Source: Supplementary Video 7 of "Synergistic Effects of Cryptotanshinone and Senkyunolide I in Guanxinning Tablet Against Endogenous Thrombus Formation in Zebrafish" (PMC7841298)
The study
The authors use living zebrafish embryos to test how a herbal tablet, its two source herbs and some of their compounds affect blood circulation after exposure to phenylhydrazine (PHZ), a chemical used to induce thrombosis in animal models.

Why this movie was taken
It is the PHZ-stimulated example without a protective drug, one of a set that also has an untreated embryo and embryos given aspirin or the tablet before PHZ. The line is Tg(CD41:eGFP), which the paper uses as its platelet-labelled line (green). Embryos were raised in PTU to block pigment, given 0.75 µM PHZ for 12 h from 84 h after fertilization, then anaesthetised in tricaine for imaging. Single panel, green fluorescence on an inverted microscope. The methods state 50 frames per second; the file has 50 frames. No clock or scale bar is visible.

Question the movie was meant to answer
How do the labelled cells behave in a PHZ-treated embryo, and how many pass through the vessels?

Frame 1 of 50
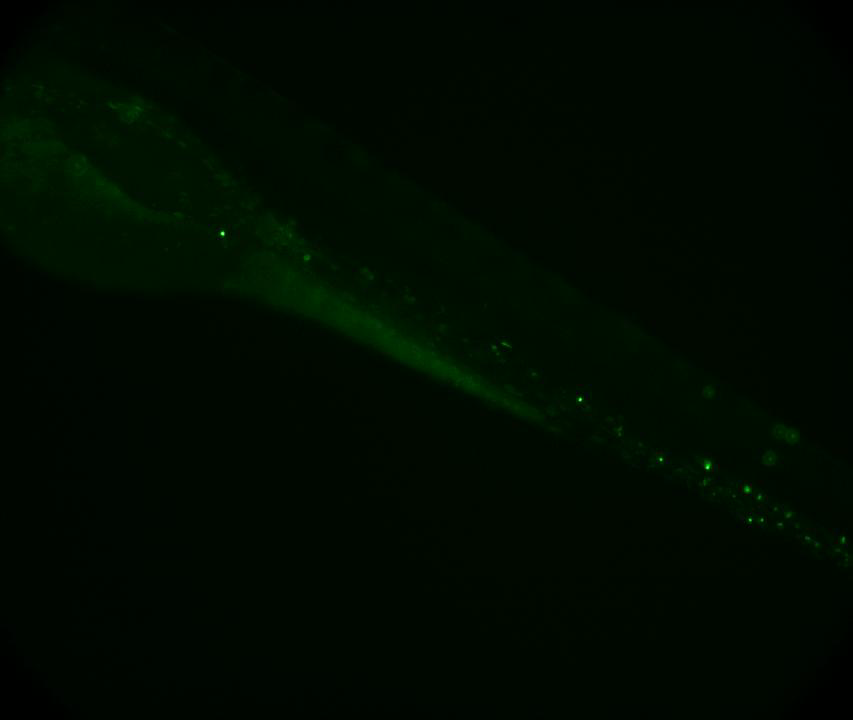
The fish is a larva about four days old, with its swim bladder and yolk toward the head end and the yolk extension tapering toward the tail. Its thrombocytes, the nucleated fish equivalent of platelets, carry CD41, the αIIb integrin subunit that binds fibrinogen and lets them stick together. Normally the heart drives them tailward through the dorsal aorta, and they return through the caudal and cardinal veins. In other work, this reporter marks thrombocytes brightly and blood stem and progenitor cells more weakly, so a glowing cell is not automatically a platelet.

PHZ oxidises haemoglobin and damages red cells; the debris and exposed membrane lipids probably promote clotting and injure endothelium. The movie tests whether thrombocytes still travel or are held up.

Here a few bright, compact cells lie scattered along the trunk, while many more crowd behind the yolk extension, in the region of the caudal vein and caudal haematopoietic tissue. That crowding need not be thrombosis, because CD41-positive progenitors normally lodge there. The diffuse glow of the yolk extension is probably autofluorescence. One cell above the yolk extension forms a short streak along the body axis, perhaps smeared by flow, but a single frame cannot separate moving from arrested cells.

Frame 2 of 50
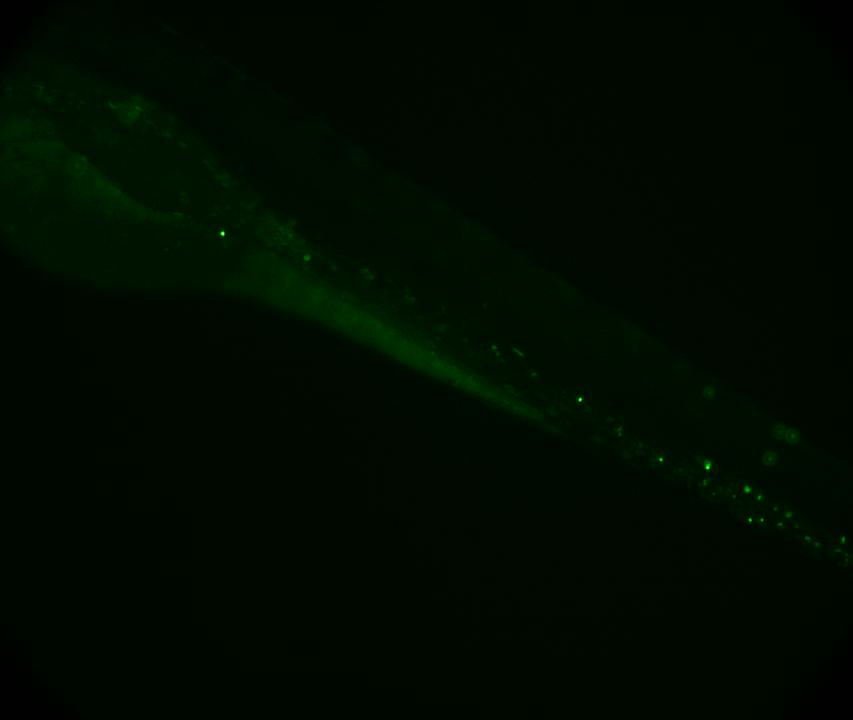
The dorsal aorta is probably still carrying blood in this PHZ-treated fish. The CD41-positive cell that was streaked above the yolk extension has moved tailward along the body axis, in the direction of arterial flow, leaving behind the small pair of cells it had been next to. Its step is about as long as its streak, as expected if it travelled throughout the exposure, so the earlier suspicion of flow smear now has support. Whatever PHZ has done to red cells and endothelium, it has not stopped flow along this stretch.

The neighbouring pair, the bright round cell behind it and the crowd in the caudal haematopoietic region all stay put. A travelling cell passing stationary ones suggests that those are held, perhaps stuck to endothelium or lodged in tissue outside the main stream. One frame interval is too short to call them thrombi, and one moving cell does not give a passage rate.

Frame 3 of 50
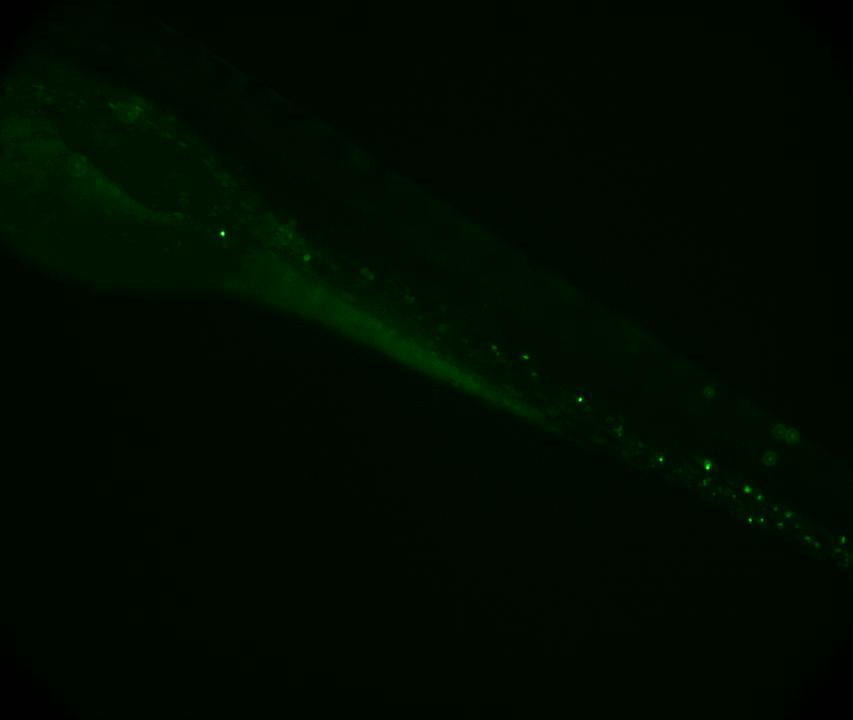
The travelling CD41-positive cell is slowing down, so flow in what is probably the dorsal aorta rises and falls rather than running steadily. The cell still moves tailward, but it ends only just beyond the leading end of its last streak. It has shrunk from a streak to a compact, brighter spot because its light now falls on fewer pixels. The brightening therefore reports lower speed, not more CD41 reporter or a second cell joining it.

The likeliest cause is the heartbeat: arterial blood surges in systole and slows as the ventricle refills. A brief catch on the endothelium, which PHZ injury could favour, would look the same at this point. If the cell speeds up again, pulsing is the better explanation; if it stays put, adhesion is.

The neighbouring pair, the bright round cell farther tailward and the caudal haematopoietic crowd have not moved, so they still look held. No other labelled cell visibly passes.

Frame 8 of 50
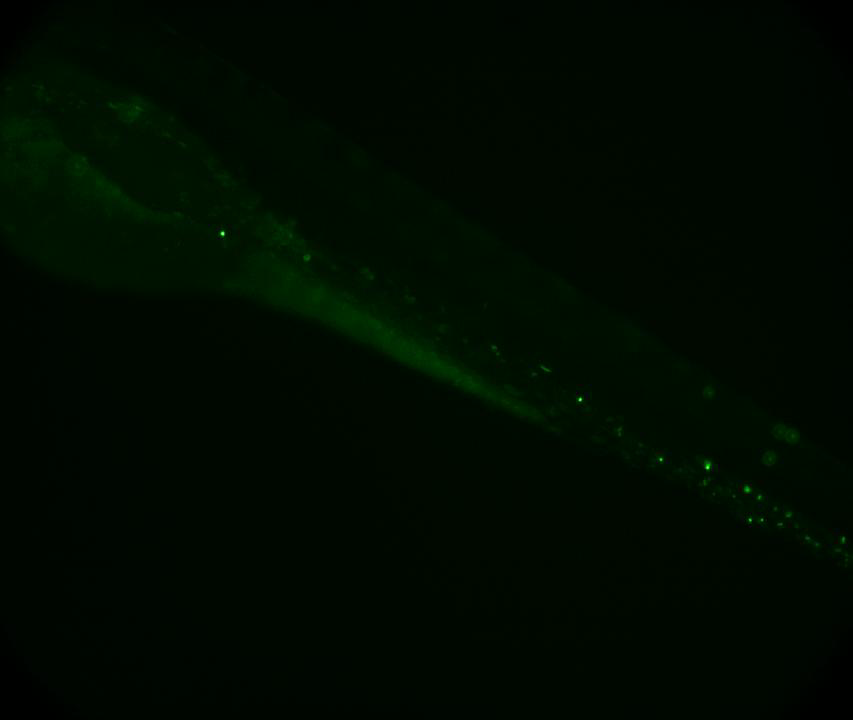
The travelling CD41-positive cell is released again, which favours the heartbeat over firm adhesion as the cause of its slowdown. It creeps slightly tailward, then stays almost in place as a compact spot for a few frames. It then stretches into a dimmer streak and moves past the faint stationary cell beside it. Blood in what is probably the dorsal aorta therefore seems to surge, nearly stall and surge again, carrying the cell without obvious backflow.

A near-stall between surges suggests that little forward pressure remains while the ventricle refills. PHZ injury could contribute, but so could tricaine's slowing of the heart, and this fish alone cannot separate them. A brief tether broken by the next pulse also remains possible; a second pause farther along would strengthen the pulsing explanation.

The neighbouring pair, the bright round cell ahead and the caudal haematopoietic crowd stay put through the renewed surge, so the force moving this cell does not dislodge them. It is still the only clear traveller.

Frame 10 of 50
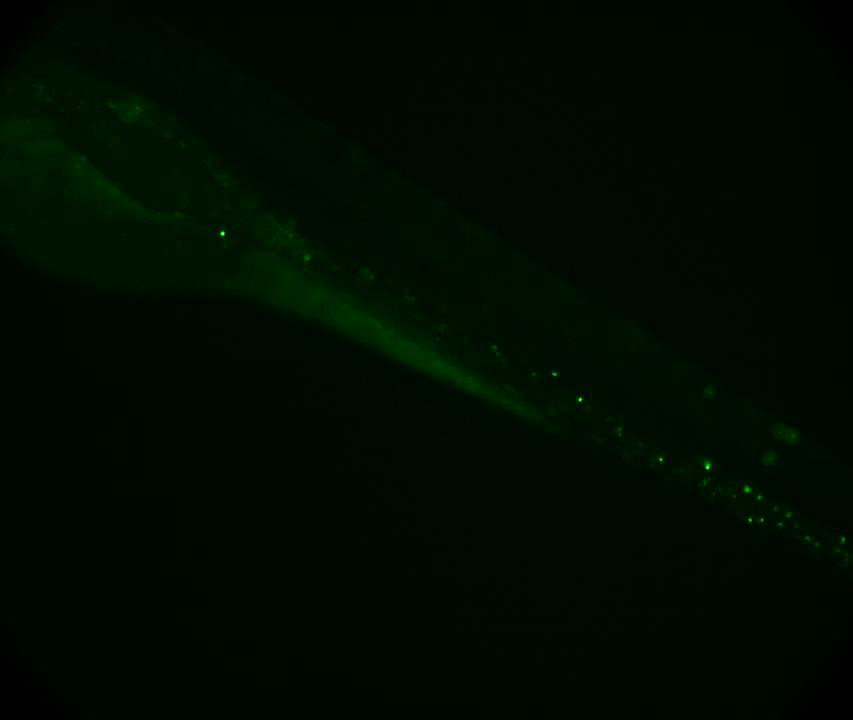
The second slowdown strengthens the case that the heartbeat paces this CD41-positive cell. After its surge past the faint stationary cell, it shortens to a compact spot just beyond the leading end of its streak, then barely advances. This repeats the earlier surge and near-stall, now farther tailward, so a single sticky site cannot explain both. Repeated brief tethering to PHZ-injured endothelium remains possible, but would have to mimic this rhythm.

The two surges are about six frames apart. At the stated 50 frames per second, that would mean roughly eight beats per second, whereas zebrafish larvae usually manage two or three. The effective frame rate is therefore probably lower, or the surges do not map one-to-one onto beats; either way, absolute speeds are unsafe.

The bright round cell just ahead remains fixed, as do the pair and the caudal haematopoietic crowd. No second traveller is clear.

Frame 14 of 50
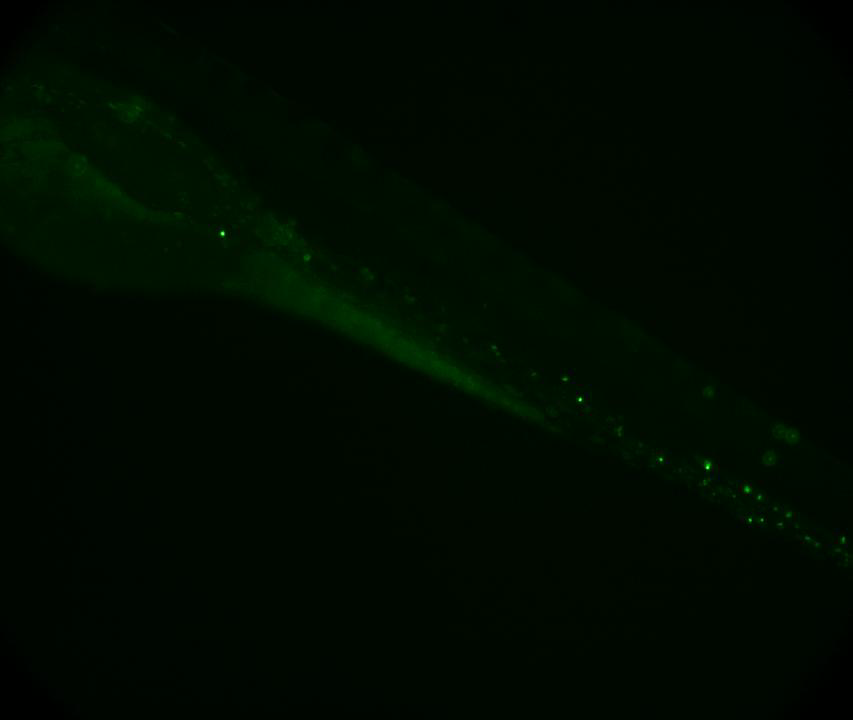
The CD41-positive cell is pushed forward by a third surge, about as long after the second as the second was after the first. This regular repeat makes the heartbeat still more likely to be pacing it. The cell holds its place for three frames, stretches briefly along the body axis, then rounds up again slightly farther tailward, with no visible backflow.

This push carries it only a short way, less far than the last surge. Flow near the vessel wall, pressure lost into side branches or a weak beat under tricaine could explain that, as could extra resistance downstream from PHZ-induced clotting; one step cannot choose among them. If each surge is one beat at two to three per second, the effective frame rate would be roughly 12 to 18 per second.

The bright round cell and the caudal haematopoietic crowd stay fixed. The traveller approaches but does not join that cell, so no aggregation is seen, and it remains the only clear traveller.

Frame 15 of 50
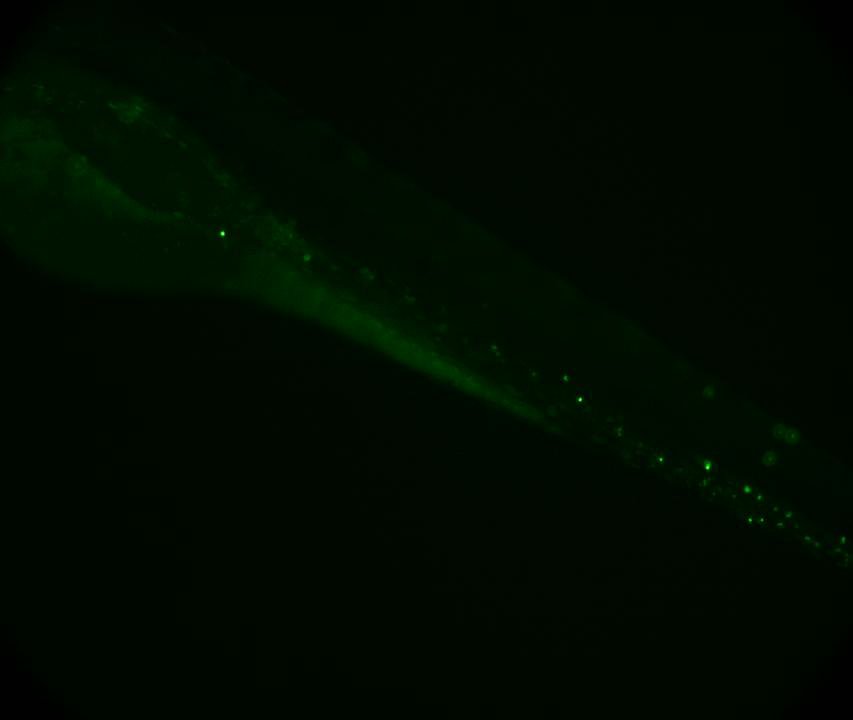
The CD41-positive traveller is in its third near-stall. It stays within about its own width of where the last surge left it, as a slightly rounder spot with no streak, so the push is over. This fits the ventricle refilling between beats, though a single quiet interval looks the same whether the cell is waiting in slow blood or briefly stuck to PHZ-injured endothelium. If the earlier spacing holds, the next surge should come about four frames from now. A cell that sits through it would shift the balance toward adhesion.

The bright round cell ahead lies a little to the ventral side of the traveller's tailward course. It is probably in or near the vein, or in the tissue below the aorta, so their closeness need not mean they share a vessel or are about to aggregate. That cell and the caudal haematopoietic crowd remain fixed, and no new labelled cell enters this stretch.

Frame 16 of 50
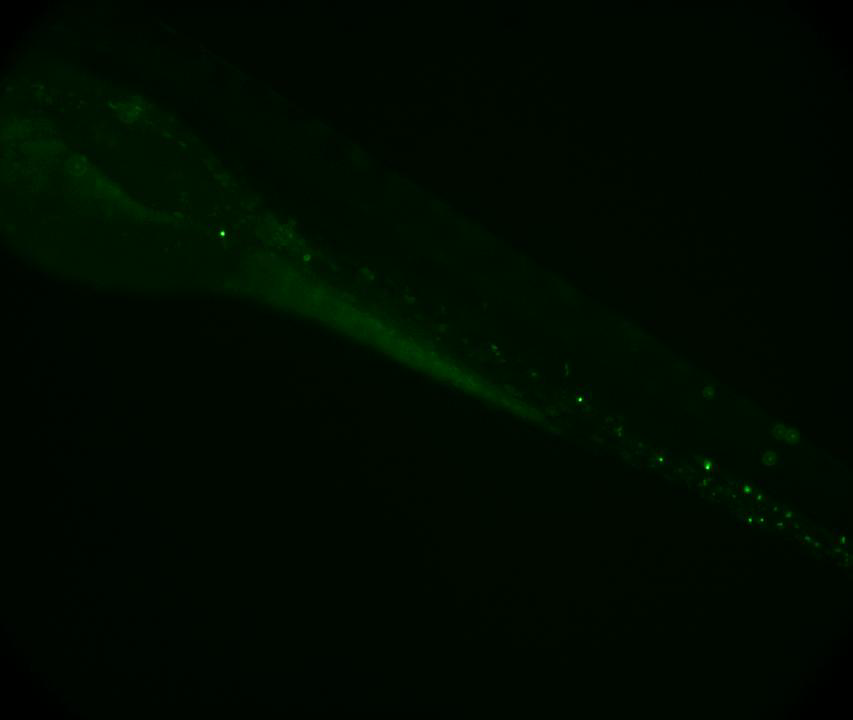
The CD41-positive traveller leaves its tailward course and heads dorsally, probably out of the aorta into an intersegmental artery, one of the side branches that feed the trunk muscle. The compact spot becomes a dim streak extending dorsally and slightly headward from where it had stalled. In other zebrafish work, the lower part of these vessels slants this way along the somite boundary, and upward flow would mark an artery rather than a draining vein. Forward flow therefore seems to reach at least one small branch despite PHZ.

The cell goes before the next surge was due. That does not make the aortic rhythm irregular, because the cell is no longer in the aortic stream; the pressure difference between aorta and branch probably drew it in between pulses. Firm adhesion is unlikely, and waiting at a branch point could explain the short third push.

The nearby bright round cell and the caudal haematopoietic crowd stay fixed, and this cell remains the only clear traveller.

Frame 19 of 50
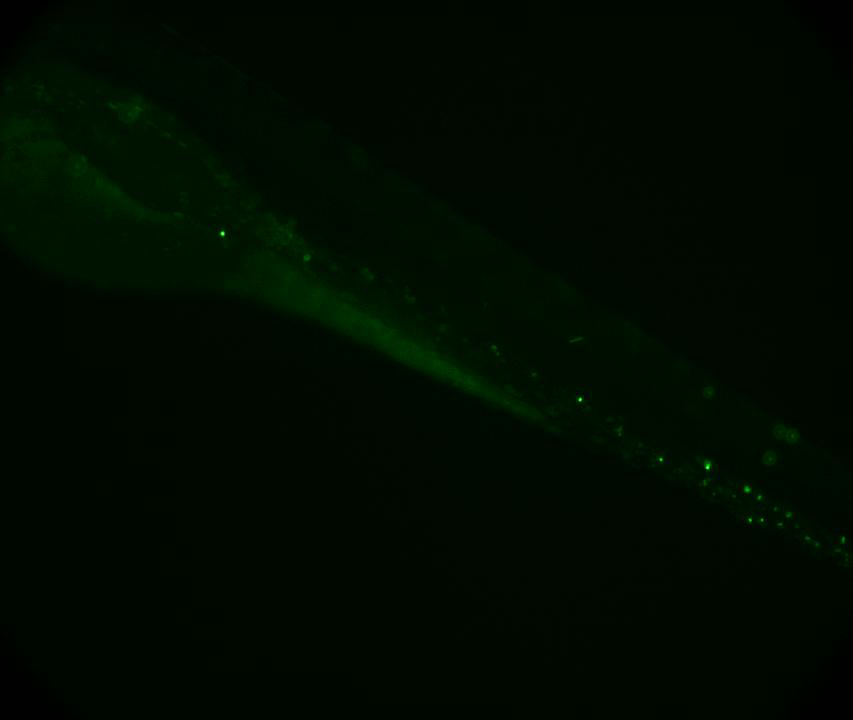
The CD41-positive traveller is following a path that fits an intersegmental artery, so the branch is probably open at least to about mid-trunk. It climbs dorsally and slightly headward, shortens to a compact spot as it slows, then stretches out again along a new heading, dorsally and tailward. In other zebrafish work, these vessels bend this way near the horizontal myoseptum because they follow the chevron-shaped somite boundaries. The turn makes an artery much more likely than random drift through tissue, although the vessel wall itself is unlabelled.

The slowdown could be a lull between beats or the cell deforming round the bend. The renewed push comes about when the earlier rhythm predicted the next surge, but the movement just after the cell entered the branch does not fit that rhythm, so pulsing inside this narrow vessel remains uncertain.

The bright round cell below and the caudal haematopoietic crowd stay fixed. No second traveller is clear.

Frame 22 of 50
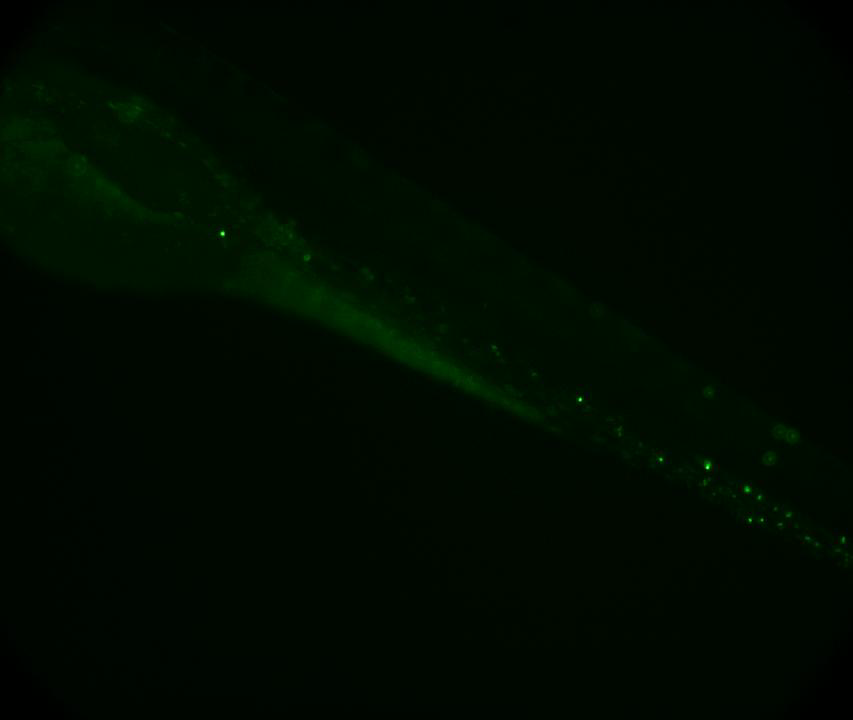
The CD41-positive traveller has probably climbed most of the intersegmental artery and is nearing the dorsal longitudinal anastomotic vessel, which links these branches along the back. It keeps its dorsal and tailward heading as a faint streak, then becomes a dim, broad disc close to the dorsal margin that moves up only slightly in the last frame. This supports an open branch along nearly its full height, so PHZ has not blocked this route.

The spreading and dimming mean the cell is leaving the focal plane, not losing its reporter or breaking up. In zebrafish, these vessels leave the midline aorta and pass to the side of the notochord and neural tube, so a change in depth is expected.

The fast step followed by slowing could be another pulse ending, or resistance at the junction; the blur makes its speed harder to judge. The fixed cells near the aorta and caudal haematopoietic crowd do not move, and no second traveller is clear.

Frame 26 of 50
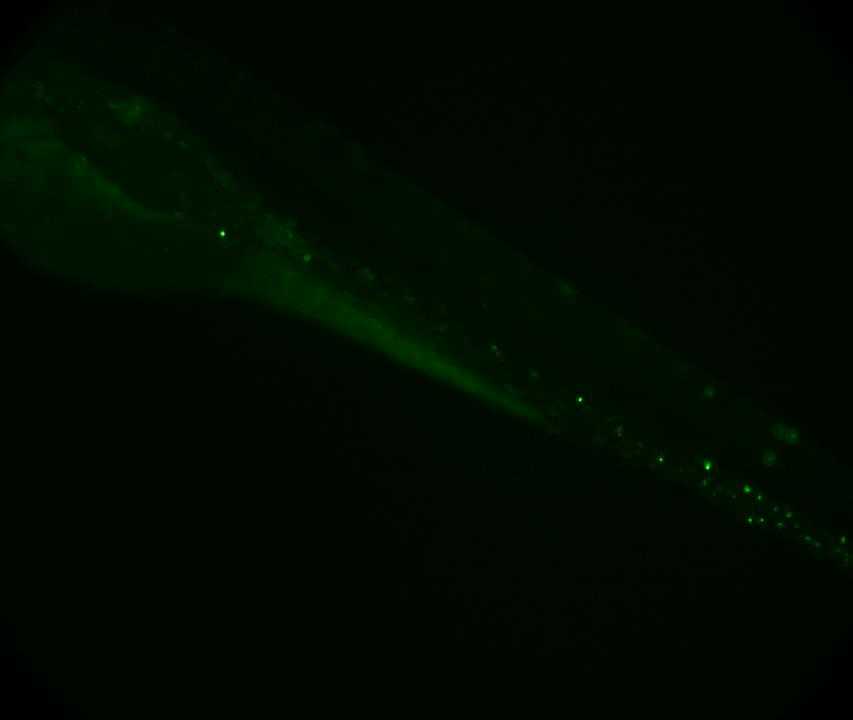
The CD41-positive traveller has probably entered the dorsal longitudinal anastomotic vessel, so blood is getting through the top of the intersegmental artery and into the vessel beyond. The broad, dim cell barely moves at first, then turns headward along the dorsal margin with steadily longer steps. The slowdown at the junction was therefore temporary, which argues against lasting adhesion or a plug there.

Headward travel does not mean reversed aortic flow. In other zebrafish work, flow in this vessel runs either way, according to local pressure differences between feeding arteries and draining veins. A vein nearer the head is probably drawing the cell on; a ventral turn would support that.

The gradual acceleration could be a damped heartbeat or simply clearance from the junction. Several blurred spots near the dorsal side farther tailward stay put; they could be arrested thrombocytes or cells outside vessels. The caudal haematopoietic crowd also stays fixed, and no second traveller is clear.

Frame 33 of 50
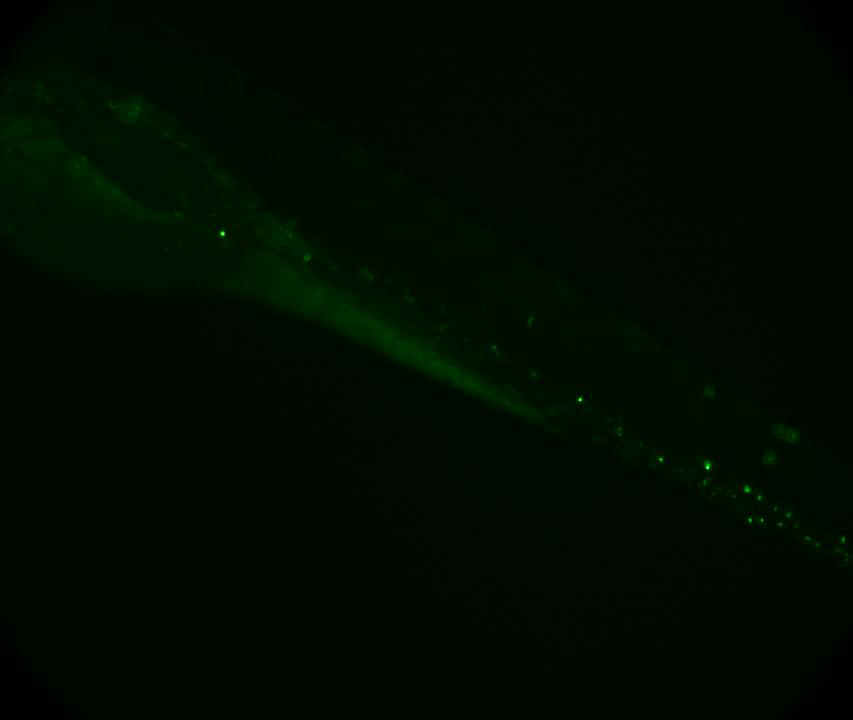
The CD41-positive traveller has probably found its way back toward the heart: it leaves the dorsal longitudinal anastomotic vessel and descends through what is likely an intersegmental vein. It makes one more long headward step, hangs back for a frame, swings ventrally and slightly tailward off the dorsal margin, slows once more, then descends steadily. The predicted ventral turn has come, so a draining vein now best explains its headward movement along the back.

On the way down, the cell regains sharpness and contrast as it nears the focal plane. Its steady descent heads ventrally and headward, and by mid-trunk its streak steepens, as if rounding the same chevron bend it passed while climbing. Crossing from artery to vein needs pressure to persist through the whole loop, so this route is open despite PHZ, at least this far.

The slow steps at the turn come about six frames after the slow steps at the top of the artery, the spacing seen in the aorta. A lull between beats is therefore a good explanation, although rounding the junction could add to it; either way, the cell did not stick. The fixed cells and caudal haematopoietic crowd remain held, and no second traveller is clear.

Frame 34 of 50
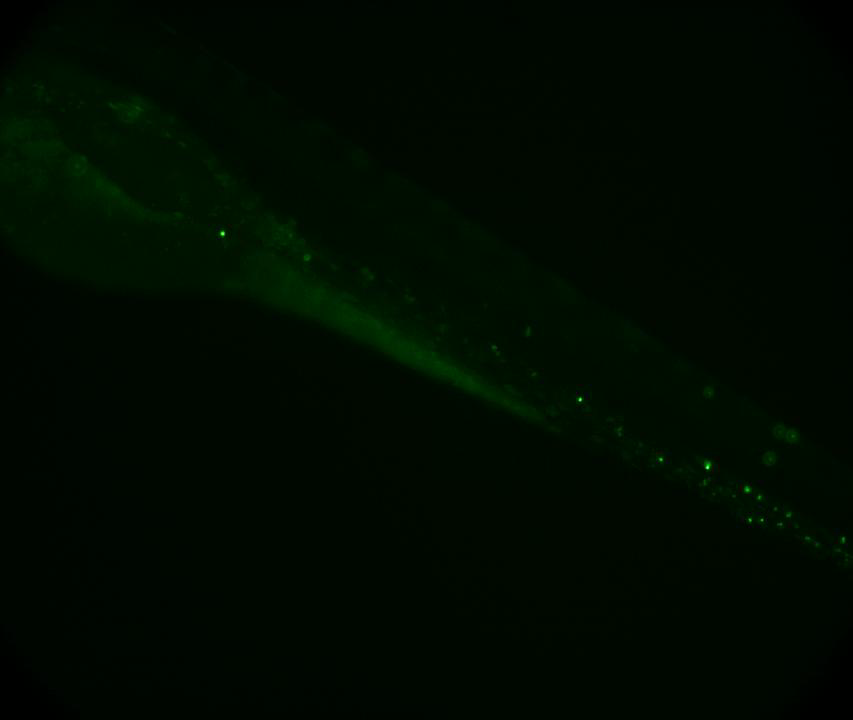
The CD41-positive traveller keeps descending through what is probably an intersegmental vein, and its course now bends as that vessel should. It moves ventrally by about one streak length, with a slight tailward drift in place of the earlier headward slant, so the steepening seen at mid-trunk was probably the start of the chevron bend. This mirrors the bend on the way up, making a second somite-boundary vessel more likely than drift through tissue.

The cell remains stretched along its path and does not round up, so it has not stalled at the bend. Blood therefore seems to be draining here despite PHZ, although one short step cannot show whether the flow is slower than in an untreated fish. If this is a vein, the cell should next join the posterior cardinal vein below the aorta and turn headward.

The neighbouring pair and the other held cells do not move, and no second traveller is clear.

